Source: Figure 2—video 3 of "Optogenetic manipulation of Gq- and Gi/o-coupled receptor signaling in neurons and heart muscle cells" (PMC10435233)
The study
The authors express light-sensitive animal rhodopsins that couple to G proteins in zebrafish larvae, in hindbrain reticulospinal V2a neurons (reported to drive locomotion) or in heart muscle cells, and test what light does.

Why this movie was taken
It is one of three tail recordings, one per light-sensitive protein. This 3-day-old larva carries SpiRh1[S186F], a Gq-coupled jumping spider rhodopsin mutant most sensitive to UV, in the V2a neurons. The larva was embedded in agarose with its tail cut free. A patterned illuminator lit a 0.30 × 0.34 mm hindbrain area with 405 nm light (0.4 mW/mm²) for 1 s; a purple circle marks when. Single panel, grey infrared view, camera at 67 frames per second. The line also carries RFP, but this view is not a fluorescence readout. The printed clock runs from −2.016 s to 4.733 s; zero is probably light onset, but this is not stated. No scale bar. The first frame is blocky, probably from video compression.

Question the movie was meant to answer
Does lighting the hindbrain affect tail movement in this larva, and if so, with what timing?

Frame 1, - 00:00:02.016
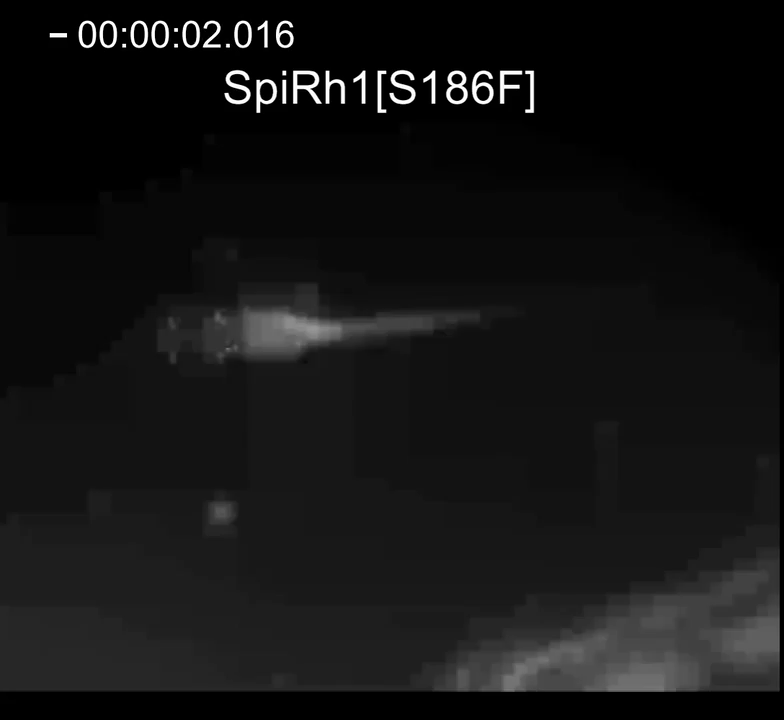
The larva's swimming circuit is probably at rest here. Its tail, cut free of the agarose that holds the head and trunk, extends almost straight behind the body with only a slight slant and no swimming bend. No stimulus mark is showing, so this is a pre-light baseline, though one blocky frame cannot prove stillness and the faint tail tip may be lost to compression.

In zebrafish, reticulospinal V2a neurons are excitatory, glutamatergic hindbrain cells that send axons into the spinal cord. There they drive locomotor circuits and motor neurons, and commissural inhibition makes the left and right axial muscles contract in alternation, so the tail beats from side to side. The free tail therefore reads out the descending command.

The experiment tests whether Gq signalling inside these neurons can start that command. Light absorbed by SpiRh1[S186F] should activate Gq and phospholipase C, producing IP3 and diacylglycerol, which release stored calcium and alter channel activity. Any depolarization would come through this cascade, so I would expect a delay after light onset and perhaps activity outlasting the pulse. Larvae also swim spontaneously and can respond to short-wavelength light itself, so a single response would not by itself prove that the rhodopsin caused it.

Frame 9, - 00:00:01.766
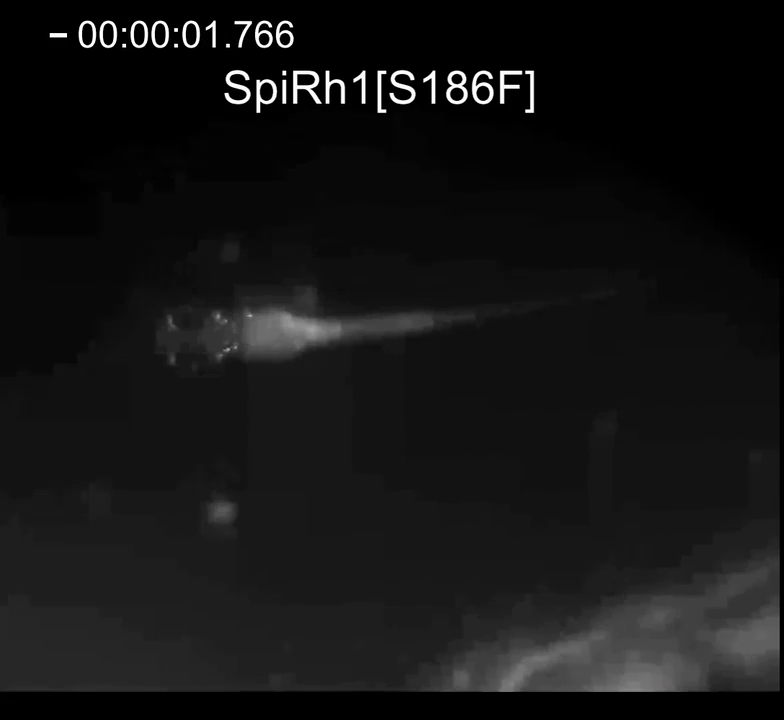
The larva's swimming circuit stays quiet over this quarter second before any stimulus mark appears. The trunk and visible tail hold the same line throughout, with no bend travelling toward the tip. Zebrafish larvae typically beat their tails at tens of cycles per second when swimming, so a sustained bout would have fitted several cycles into this interval, and successive frames should have caught the tail in different positions. The spinal motor neurons are therefore probably not receiving a swim command, although V2a activity too weak to recruit muscle would be invisible here.

The far tail now shows as a thin continuation of the same slanted line. This is compression clearing rather than the tail extending, and it supports the earlier suspicion that the tip had been lost. The slight slant is probably this larva's resting posture, giving a usable reference for judging later bends.

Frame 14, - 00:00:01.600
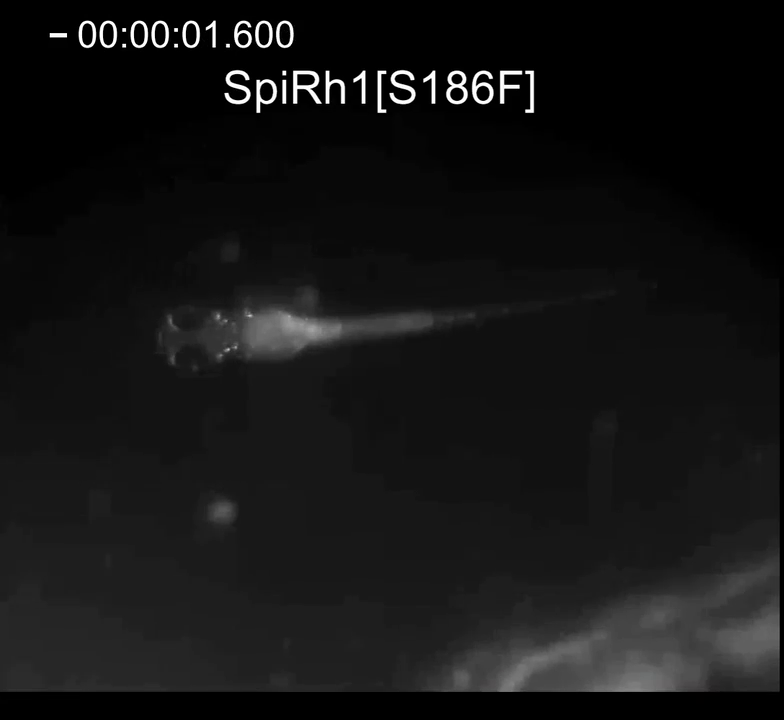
The larva stays at rest, with no visible motor output and no stimulus mark. From frame to frame the tail keeps the same slanted line from the trunk outward, extending the quiet baseline to about 0.4 s. The successive views are about 33 ms apart, so they cannot follow each tail beat. Even so, a swim bout should still have displaced or blurred the tail in some of them, and a brief twitch between views is the main thing that could be missed.

The two dark eyes now stand out on either side of the head as compression clears; the head itself has not moved. Their position matters for the test: the targeted hindbrain lies just behind them, so scattered 405 nm light could probably reach the retinas and trigger a visually driven response. A later tail movement would therefore need comparison with larvae lacking the rhodopsin.

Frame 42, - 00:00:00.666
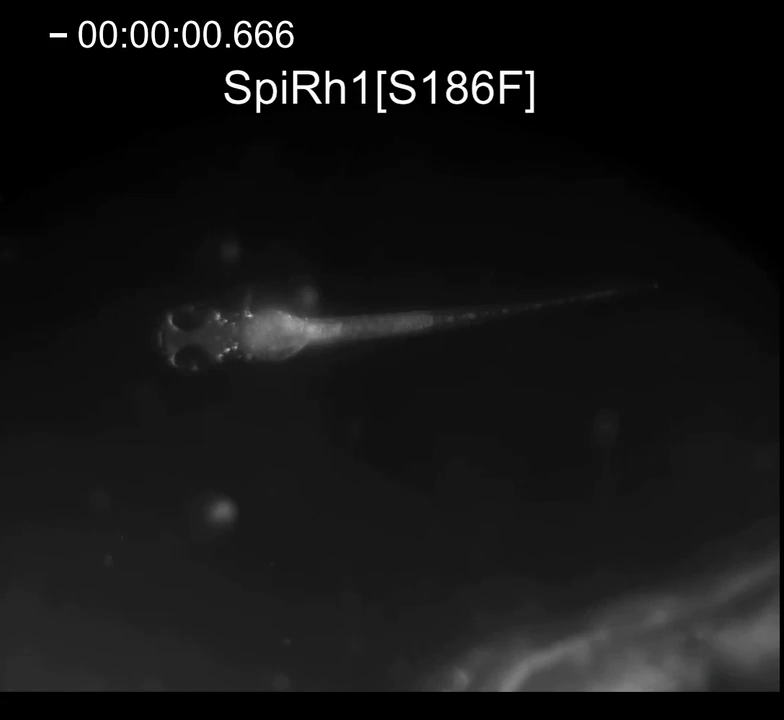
The swimming circuit is still at rest, so the visible baseline now spans about 1.35 s with no stimulus mark. The head, trunk and tail keep the same line, and the tail tip, now resolved, lies along the same slanted resting posture with no side-to-side displacement. Frames 33 ms apart show neither a bout nor a single flick in this interval.

This quiet period says something about the tool. If the larva's V2a neurons carry SpiRh1[S186F] as intended, having the receptor there under infrared viewing light is not enough to produce visible swimming. That fits a UV-sensitive pigment, which should absorb almost no infrared, and gives no sign of strong Gq signalling in the dark. Weaker signalling that leaves the neurons below the threshold for recruiting muscle cannot be excluded.

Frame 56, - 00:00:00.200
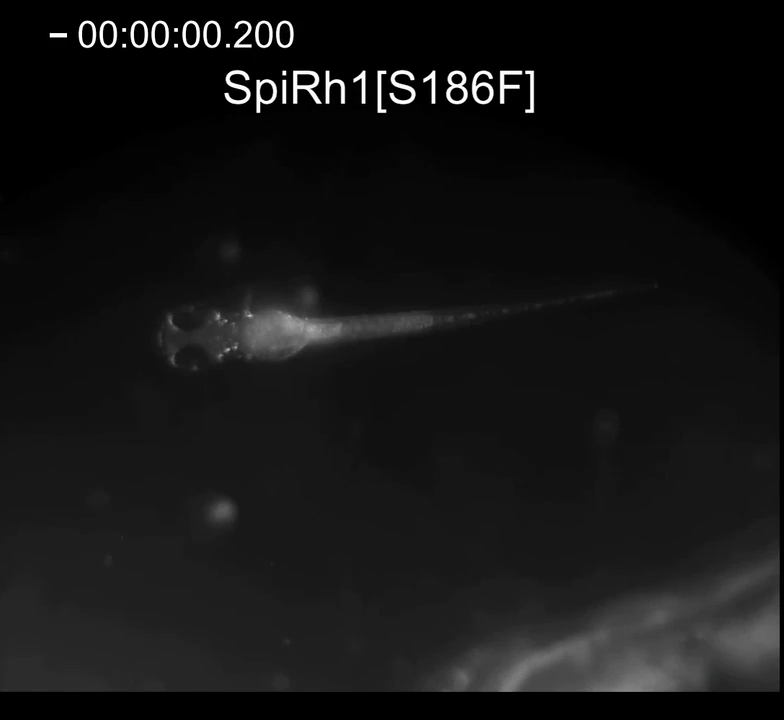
The larva's swimming circuit remains silent, with the head, trunk and tail tip holding the same resting line and still no stimulus mark. The visible baseline now spans about 1.8 s and ends 0.2 s before clock zero, with no bend or flick in any frame.

If zero is light onset, the motor system will probably enter the pulse from rest, without an ongoing bout to confuse the timing of any response. The baseline is still short for estimating how often this larva swims on its own. Around 3 days, zebrafish larvae swim in infrequent episodes that can last seconds; short, frequent bouts separated by glides are typical from 4-5 days (PMC7029186). In related tests with blue or green pulses, 3-day siblings lacking the light-sensitive protein moved in about 2-25% of trials (PMC10435232). A bout soon after light onset would therefore be suggestive, but repeated trials and receptor-free siblings would be needed to separate Gq-driven V2a activity from a spontaneous swim.

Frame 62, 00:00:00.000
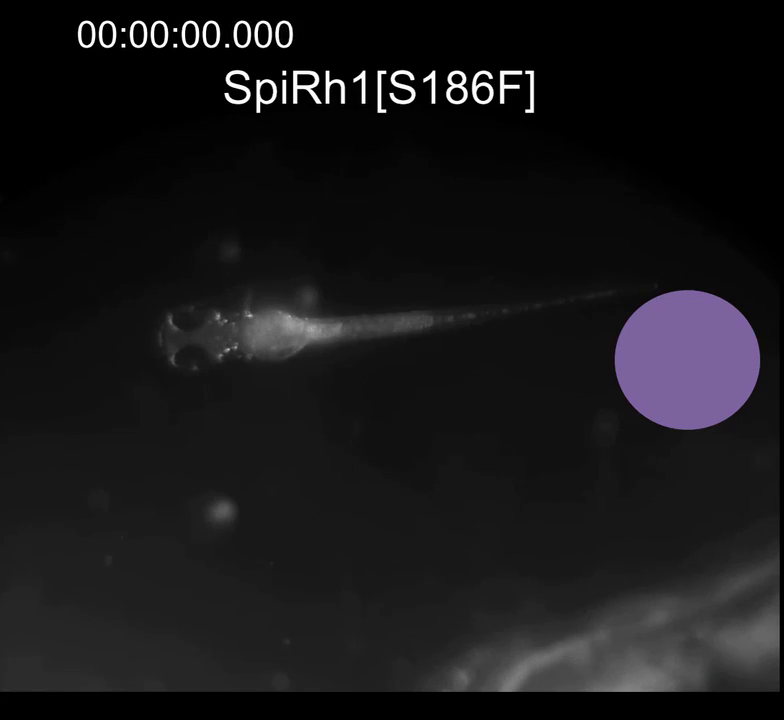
The hindbrain light has just come on, and the larva enters the pulse from rest. The stimulus mark is absent at −0.033 s and present at 0.000 s, which supports clock zero as light onset to within about 33 ms. The trunk and tail still lie along the resting line, so the quiet baseline now covers the full 2 s before light. The mark is an overlay beside the tail tip and not the lit area, though it could hide a tail bend toward that side.

Inside the V2a neurons, SpiRh1[S186F] molecules that absorb 405 nm light should now be isomerizing their retinal, a step that takes picoseconds in rhodopsins generally. Forming the active state, engaging Gq and switching on phospholipase C take longer. Fly photoreceptors complete a similar cascade within tens of milliseconds using tightly packed microvilli, which V2a neurons lack, so a slower start is likely here. A still tail at this instant therefore says nothing yet about whether the tool works.

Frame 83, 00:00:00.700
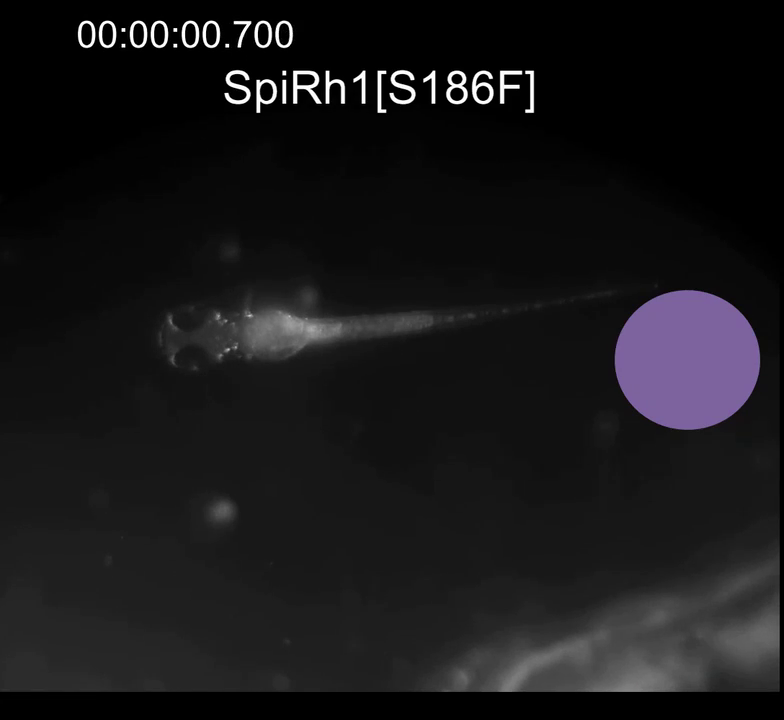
The larva's swimming circuit is still producing no visible output 0.7 s into the light. Trunk and tail keep the resting line in every frame while the stimulus mark stays on, so neither a bout nor a clear flick has occurred, although the mark could hide a bend of the tip toward its side.

This silence limits how fast the tool can be working. In related zebrafish work, a fast channelrhodopsin in the same V2a neurons started tail movements about 0.1 s after light onset, because the light-gated channel itself carries the depolarizing current; another channelrhodopsin took 1.2-1.6 s on average (PMC10435232), so delay alone does not identify a Gq cascade. SpiRh1[S186F] must work through Gq and phospholipase C. The neurons may be building up IP3 and calcium, or losing the PIP2 that keeps some potassium channels open, while still below the threshold for driving motor neurons. Low expression, too little light or weak coupling would look the same so far.

Any bout from now on would fit a slow cascade, but also a delayed response to the light itself or a spontaneous swim.

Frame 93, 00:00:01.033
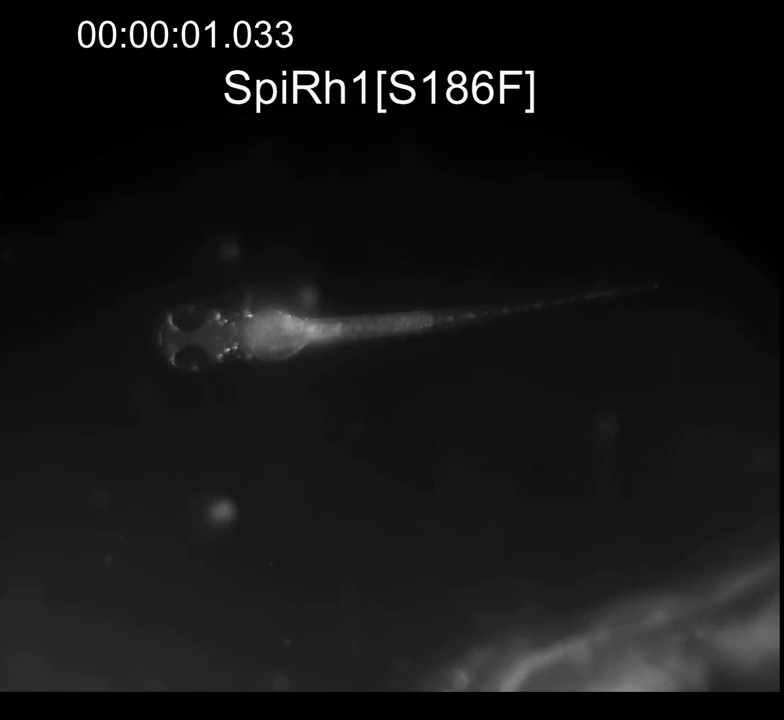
The larva's swimming circuit has passed through the whole light pulse without a visible swim. The stimulus mark is still on at 1.000 s and gone by 1.033 s, matching the 1 s pulse, and the tail holds its resting line in every frame. There is no bout in this interval and no immediate twitch as the light ends.

Light-off need not end the signal. In purified form, SpiRh1[S186F] is bistable: violet light converts it to a stable photoproduct that absorbs near 540 nm, and the mutant still raises calcium in cultured cells when lit (PMC6513861). A channelrhodopsin current, by contrast, soon decays in the dark. In the V2a neurons, receptors activated during the pulse could therefore go on driving Gq until kinases and arrestin quench them, while IP3, calcium and channel changes outlast the light. The neurons could still reach threshold. A bout now would have a latency above 1 s, fitting a slow cascade, though light-off itself becomes another possible trigger.

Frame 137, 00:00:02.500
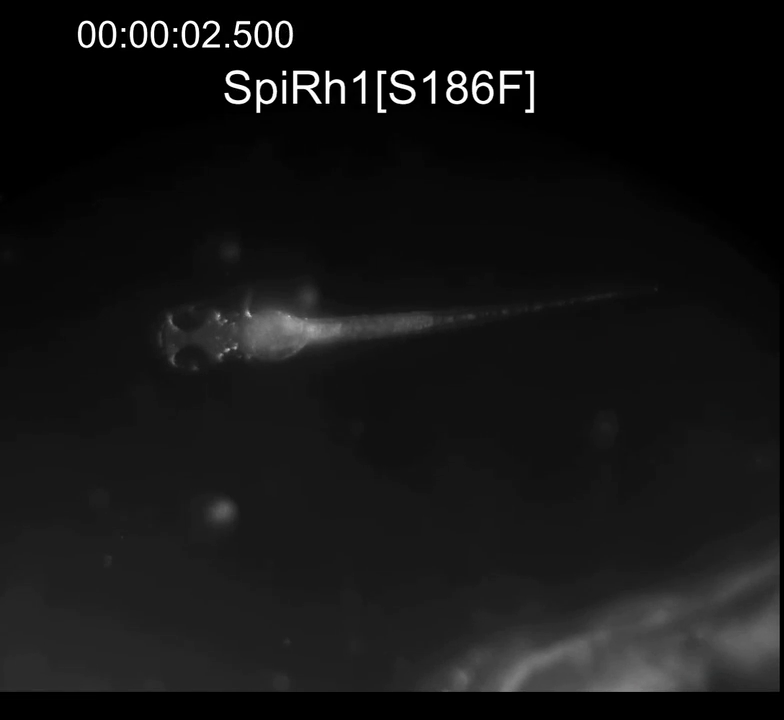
The larva stays at rest for about 1.4 s after light-off, then probably makes a very small movement. Trunk and tail keep the resting line in every frame through 2.400 s, so no bout occurred in this interval. The bright spot at the base of one pectoral fin starts to change at about 2.37-2.43 s, and by 2.500 s the tail tip has shifted to one side by about 0.4% of body length, while the head stays fixed. Two body parts changing at nearly the same time suggests weak muscle activity, perhaps the start of a bout, but a shift this small could also be a postural adjustment.

If this is motor output, it comes about 2.4-2.5 s after light onset. Such a delay would fit Gq signalling that outlasts the pulse and slowly brings V2a neurons to threshold. A rapid startle to light-off is less likely this late, but spontaneous movement remains possible. Alternating bends would show whether the spinal swimming circuit has been recruited.

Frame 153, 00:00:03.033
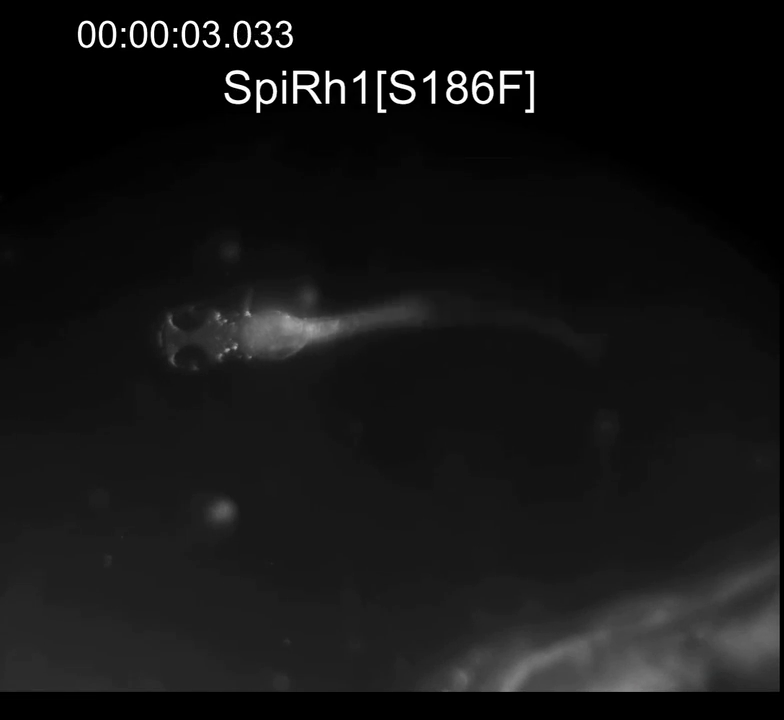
The larva's swimming circuit has now built up from a barely visible movement to unmistakable tail beating. The small shift seen at 2.500 s persists and grows: the tail is displaced by about 1% of body length at 2.633 s, then from about 2.73 to 2.90 s it moves away from rest and partly back, with excursions of about 1-3%. Larger bends follow at 2.933-2.967 s. By 3.033 s the near tail has swung to one side while the far tail curves the other way, blurred by speed, and the head stays held in agarose. Reversing curvature along the tail suggests left and right axial muscles contracting in turn rather than a one-sided flick.

Weak movement therefore begins about 2.4-2.6 s after light onset and strong output about 2.9-3.0 s, roughly 1.9-2.0 s after light-off. This start is graded over several tenths of a second. Slowly rising V2a excitation through lingering Gq signalling could recruit more motor neurons step by step, but a spontaneous bout can also build up. Native hindbrain photoreception, which in younger zebrafish embryos evokes movement 1-2 s after a flash, remains possible too.

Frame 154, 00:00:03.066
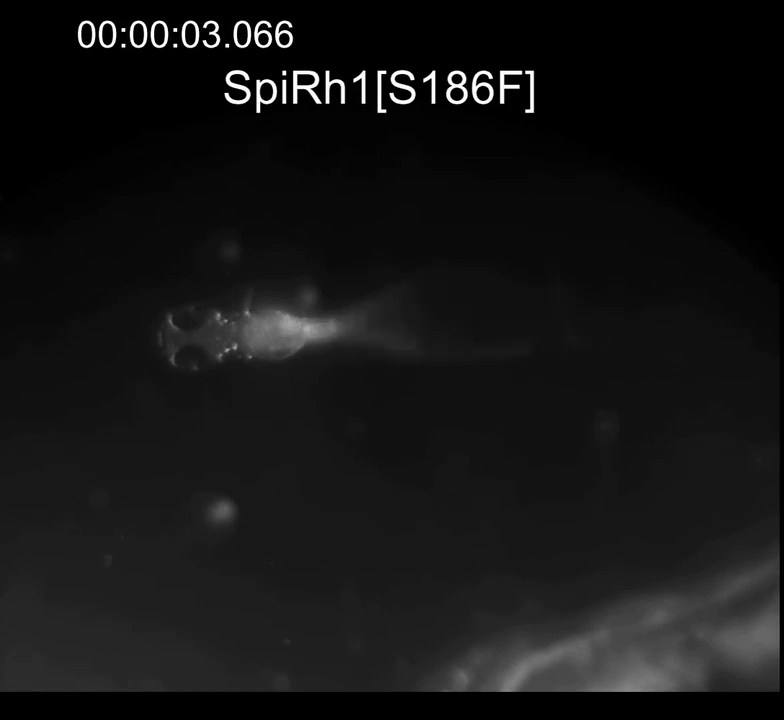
The larva is now swimming: the trunk behind the yolk has swung from one side of the resting line to the other within 33 ms, while the head stays fixed. The near tail is smeared into a fan, and along the edge on the new side the farther tail curves back the opposite way. This reversal supports the earlier reading of left-right alternation and makes a one-sided flick unlikely.

A swing across the midline in 33 ms or less implies roughly 15 beats per second or more, within or below the range typical of zebrafish larvae. The smear suggests much of the sweep fell within one camera exposure (at most about 15 ms), so the true rate may be higher, though blended video frames could exaggerate it.

The Gq cascade is far too slow to time individual beats. If it is the trigger, it probably supplies sustained V2a excitation, while spinal circuits with commissural inhibition set the rhythm. The rhythm itself cannot separate this from a spontaneous bout.

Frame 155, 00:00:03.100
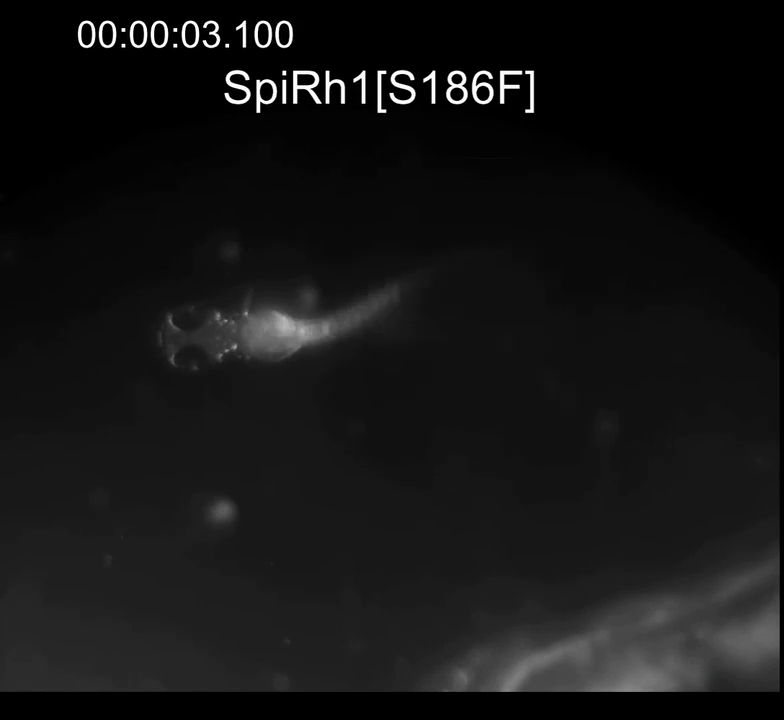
The larva's spinal circuit keeps alternating. The tail has swung back across the midline to the side it left before 3.066 s, while the head stays fixed. Repeated side changes support rhythmic swimming over a single startle bend or struggle to one side. The near tail is now sharp enough to show its segmented muscle blocks (myomeres), so this part is probably near its turning point, where one side's contraction gives way to the other's. Farther back the tail curves toward the body axis, as expected if the bend travels from head to tail, although two views cannot track that wave.

One crossing per 33 ms would give about 15 beats per second, but three crossings in that time, about 45 per second, would look the same. Zebrafish larvae of 3-5 days beat mainly at 20-40 per second (PMC7029186), between these values, so the rate cannot be settled here. Side-to-side movement, counting its small build-up, has now continued for almost 0.4 s with no light, so whatever drives it persists in the neurons or circuit.

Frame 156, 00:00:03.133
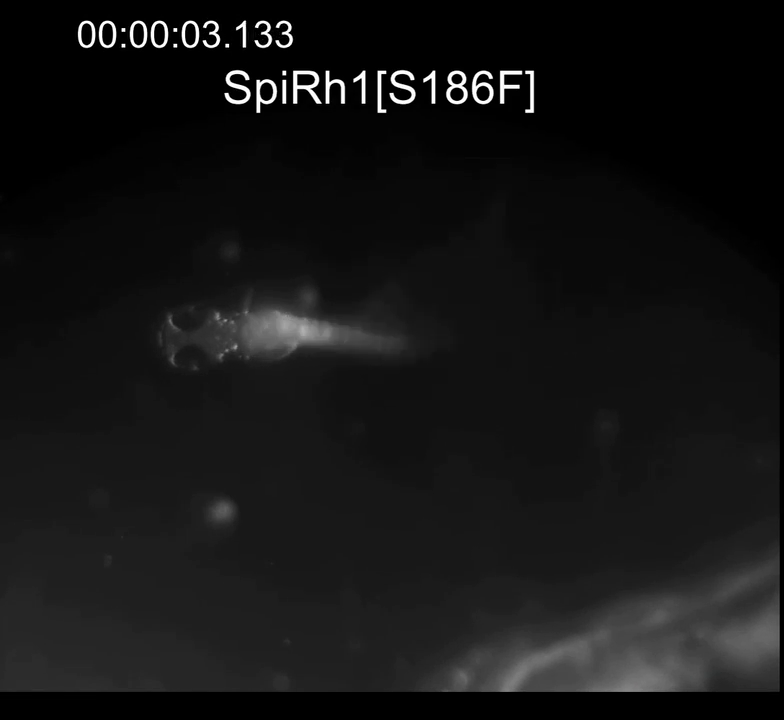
The spinal circuit continues to alternate, and the bout now spans about 0.4 s including its small build-up, reaching more than 2.1 s past light-off. In 33 ms the near tail has swung from its curved position to slightly past the head-trunk axis on the opposite side, while the head stays fixed. The muscle that shaped the previous bend has probably relaxed as its opposite contracts, with stiffness and water drag also shaping the return.

The near tail is now straighter and smeared at its edges, so it was probably caught in mid-sweep. A faint trace of the far tail remains on the side just left. This may be the tip lagging, as expected for a head-to-tail wave, but exposure or frame blending could also mix positions from different instants.

Another side change strengthens the case for rhythmic swimming, without resolving beat rate or trigger. Probably, sustained excitation holds the circuit active, but the movement cannot show whether Gq signalling supplies it.

